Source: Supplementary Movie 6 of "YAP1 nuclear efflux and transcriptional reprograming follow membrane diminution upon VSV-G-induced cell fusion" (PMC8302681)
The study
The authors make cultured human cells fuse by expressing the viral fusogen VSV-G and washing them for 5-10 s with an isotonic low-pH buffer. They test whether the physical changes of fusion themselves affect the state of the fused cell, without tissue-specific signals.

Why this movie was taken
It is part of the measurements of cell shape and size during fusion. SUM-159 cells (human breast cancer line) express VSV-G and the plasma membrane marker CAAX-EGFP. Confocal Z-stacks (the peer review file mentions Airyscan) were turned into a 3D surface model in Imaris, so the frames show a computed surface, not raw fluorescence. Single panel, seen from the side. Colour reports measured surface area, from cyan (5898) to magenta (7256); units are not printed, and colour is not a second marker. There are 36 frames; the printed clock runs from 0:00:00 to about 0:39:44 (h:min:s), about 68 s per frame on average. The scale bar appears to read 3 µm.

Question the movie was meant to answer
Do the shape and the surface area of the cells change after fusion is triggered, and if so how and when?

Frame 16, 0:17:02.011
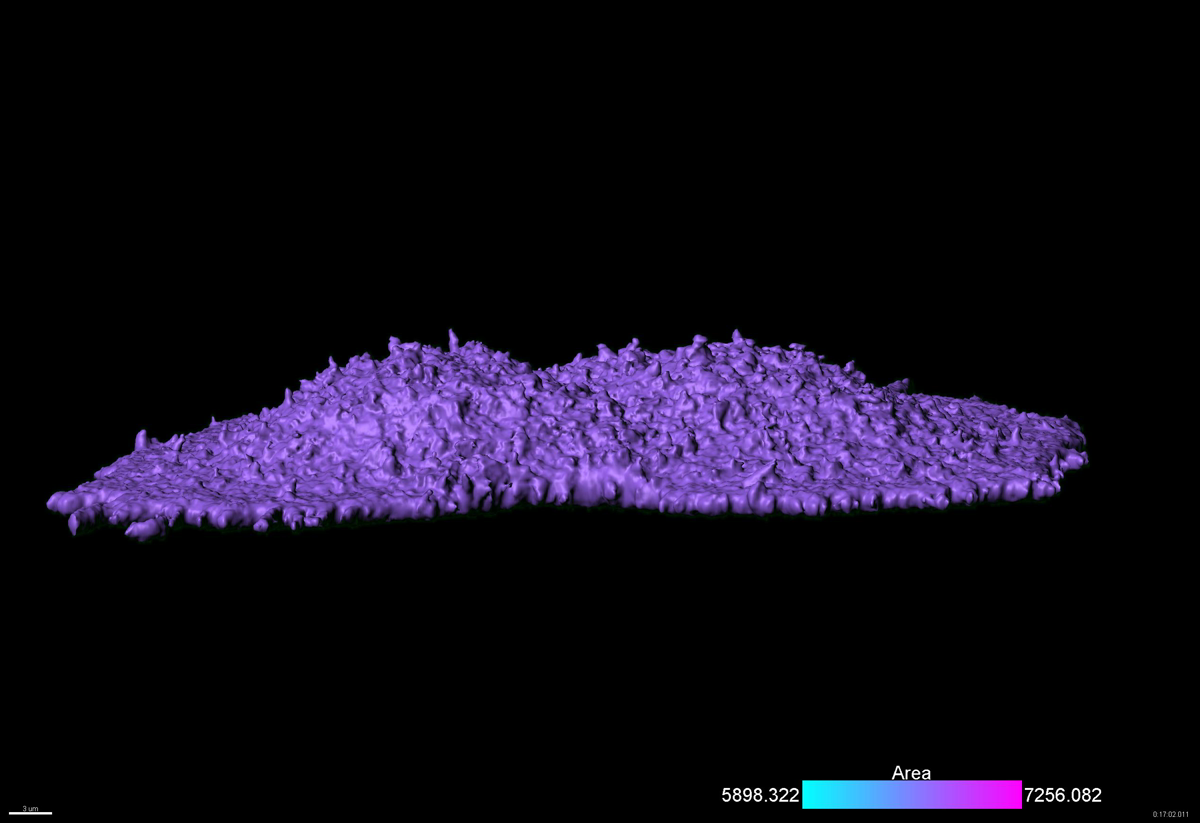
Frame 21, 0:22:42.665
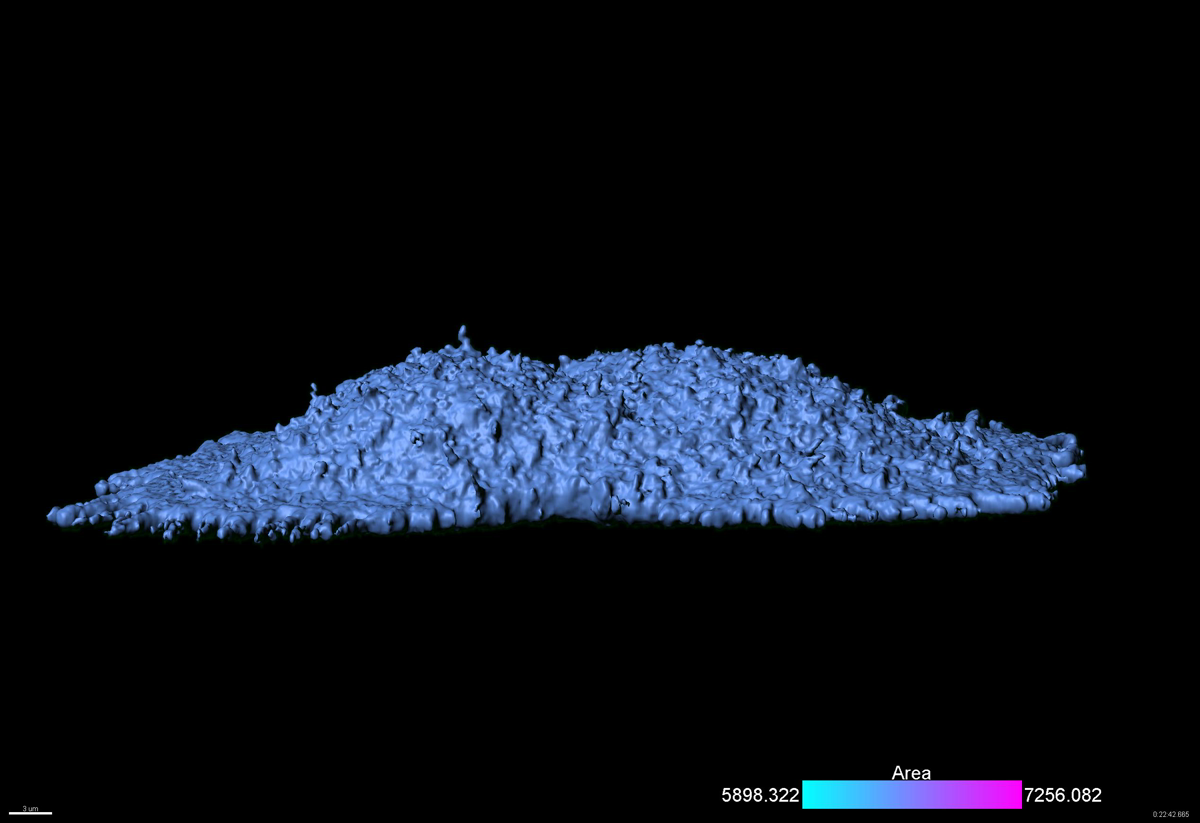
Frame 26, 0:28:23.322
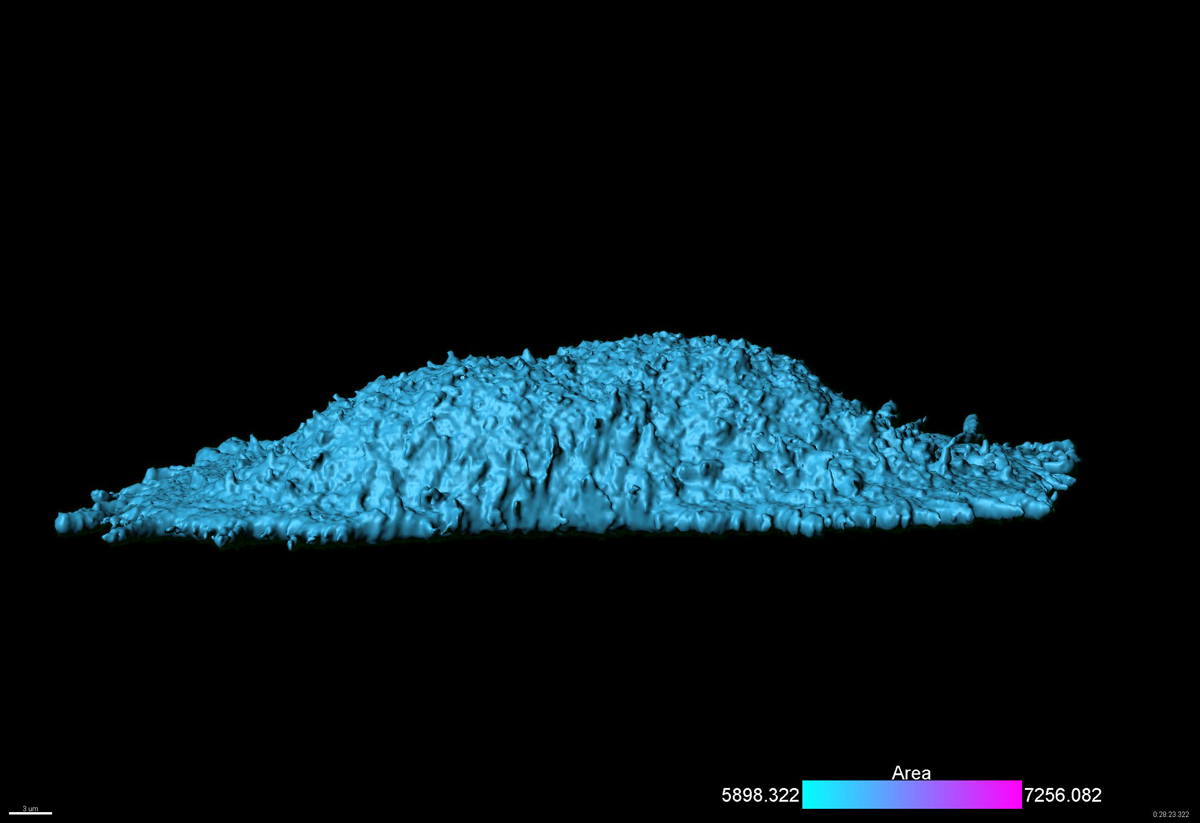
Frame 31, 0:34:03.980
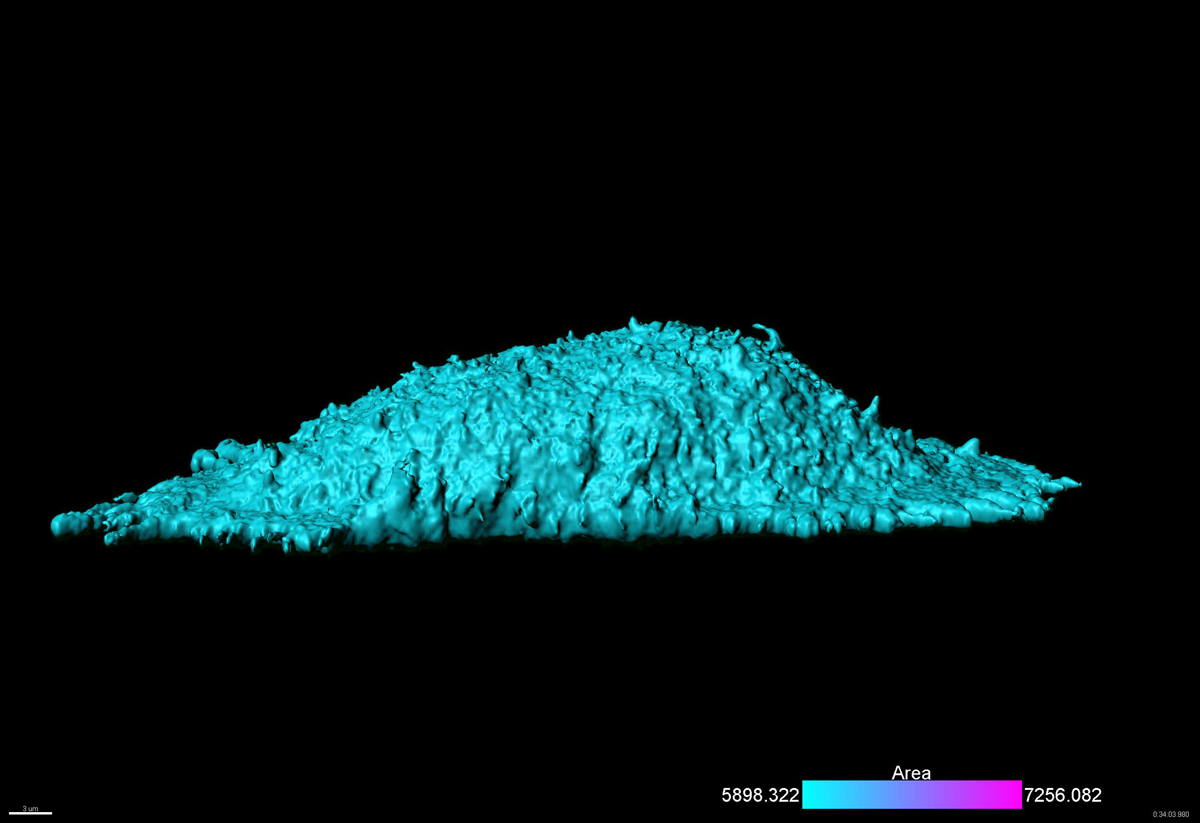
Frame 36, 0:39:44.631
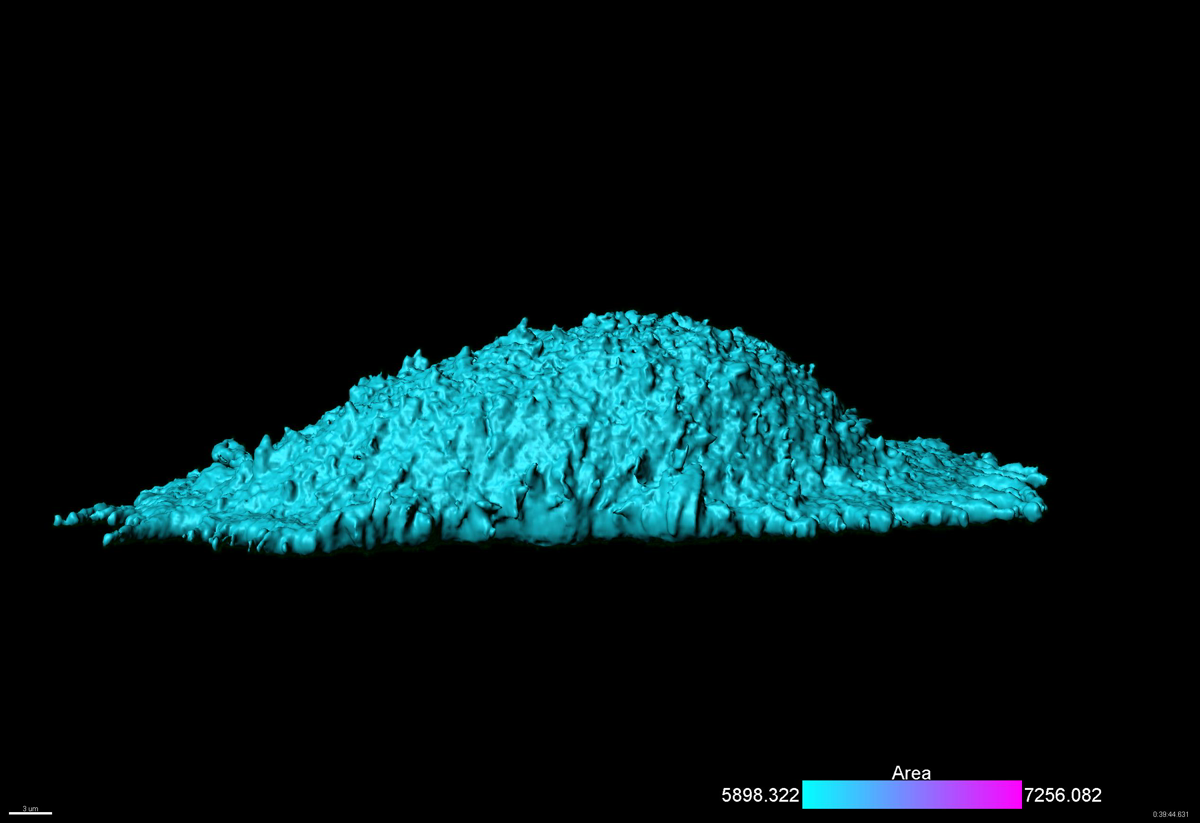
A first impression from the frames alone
Long-lived rounded knobs that become a stalked cluster. Frames: smooth rounded swellings appear on the far edge of the left skirt around frames 22-23. They grow into a row by about frames 25-28, stand out as near-spherical knobs by frames 31-33, and are reduced to one lumpy stalked ball by frames 34-36. They last about 15 minutes in total, although the identity of each knob between frames is uncertain. Established: ordinary blebs usually retract within a minute or two. Inference: they may be stable blebs without a contractile cortex, migrasome-like or vacuole-like swellings, or places where slack membrane collects as the sheet thins. The apparent change from several knobs to one could be coalescence, resorption or shedding. They may be a local store of membrane during the area decline.

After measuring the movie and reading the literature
Lasting edge knobs on a shrinking fused cell
In one pair of cells made to fuse, a few rounded lumps about 2 micrometres wide stayed in place for roughly 10-18 minutes on the thinning edge, while earlier surface protrusions changed almost completely from one minute to the next.

What decides this finding could not be tested: there are no raw slices, no actin or cytosol channel, and no unfused cells with a membrane marker. What follows concerns one fusing pair.

When two cells fuse and the syncytium rounds up, its thin margin gives up surface. The first reader saw rounded knobs along the far left margin then, and asked whether they were long-lived and a membrane store.

The knobs are present. They rise as low humps around frames 20-23, stand as a row by 25-30 and look nearly spherical at 31-33; one crumpled, overhanging ball remains at 34-36. One is tracked for about 18 minutes within 9 pixels. A second is secure for about 10 minutes; earlier it is faint and its track steps by 11 pixels. The skyline has almost no frame-to-frame memory while early protrusions are active (0.06) and a strong one later (0.64-0.72; shift null 0.13).

Two parts of the description change. Merging is not supported: between frames 33 and 34 the outer knob drops away while the other keeps its position and top, though it widens somewhat. Nor is the left flank special: right-skirt lumps last 11-13 minutes and vanish, after which that side shows no persistence.

The likeliest reading is modest: ruffle folds left standing as the sheet subsides. Grooves, crumpling, ruffles on the same edge at the start and upright edge ruffles in a sister movie's sections favour it. The sheet clearly falls around the right lumps and outside the left ones. Against it, the saddle between the left knobs sank only 4 pixels while they grew, and their roundness suits blebs. The surface is computed from a thresholded stain, and a tear in the last ball's mesh warns against trusting fine shape. A store is unlikely to matter: five knobs hold roughly 50 square micrometres, about 4% of the area range (estimate; the two scale bars disagree).

No clear repeat was found in 5 movies opened, 4 of them viewed. A lasting ring in Movie 2 is a possible counterpart, but similar rings precede fusion.

The paper describes early ruffling and protrusions and attributes area loss to endocytosis. Retrieved passages do not mention the late knobs, although a lump like the last ball is visible, unlabelled, in Fig. 4a. The nearest opened work is bleb-like storage of surface during rounding (PMC4807848); only the fused-cell setting and the persistence are left as new.

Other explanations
1. Stable or cortex-poor blebs (about 0.27). For: smooth, near-spherical, 1.5-2 µm, sessile, and growing while the local saddle hardly sinks. Against: grooves and crumpling. No cytosol or actin channel. Movie 4 edge lobes are actin-lined but in another line.
2. Surface-reconstruction effect, debris or extracellular material merged by the threshold (about 0.18). For: computed surface from a membrane stain; features vanish between successive frames (33-34 left; 27-28 and 28-29 right); torn mesh at frame 36. Against: same sites recovered in 10-17 successive volumes, growing gradually out of the sheet. Exact shape is unsafe.
3. Migrasome-like bodies, vacuole-like dilations or shedding (about 0.05). Against: they sit on the sheet or its far edge, not on visible retraction fibres, and no detached body is seen. Vacuole-like dilations on the adherent face would be out of view.
4. Coalescence of A into B. Position and top of B unchanged, but width rises modestly and the hidden face is unseen: not supported, not excluded.
5. Camera or sample drift. B's top is stationary while the adjacent outer sheet falls, so drift alone cannot explain that; it may contribute to the fall in frames 16-23.

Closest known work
Nearest opened besides the source: PMC4807848 (opened in passages). Excess surface is stored in bleb-like protrusions when spread cells round up in about 30-60 s. Same: rounded protrusions accompany a spread-to-rounder change. Different: dense protrusions over the whole surface after detachment, measured by electron microscopy. What is left as new is only the setting and persistence: a few sessile knobs at thinning margins of one fused pair for 10-18 min.
PMC8302681 (source, opened in passages): same movie; early ruffles and protrusions reported, late knobs not.
PMC8355319 (abstract only): 3D ruffle collapse and sealing; lifetimes not compared.
PMC11507850 (abstract only): ruffle review.
PMC4632591 (abstract only): bleb retraction model.
No paper on lasting knobs in fused cells appeared in 6 searches: weak evidence of absence.

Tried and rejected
First crop missed the cell. A wide contour window gave high persistence already in frames 11-20 because it included the static slope of the body; repeated with x 150-265 and a shift null. Coalescence tested by position and width: not supported, not excluded. Membrane store tested by an area estimate: too small. The right skirt was meant as a negative control but has persistent lumps in frames 16-28 and none after 29; its tracks after 28 jump and were not used. Full subsidence as the cause of the left knobs' prominence is only partly borne out (saddle fell 4 px). Volume, raw slices and the hidden far face cannot be recovered from a rendered side view.

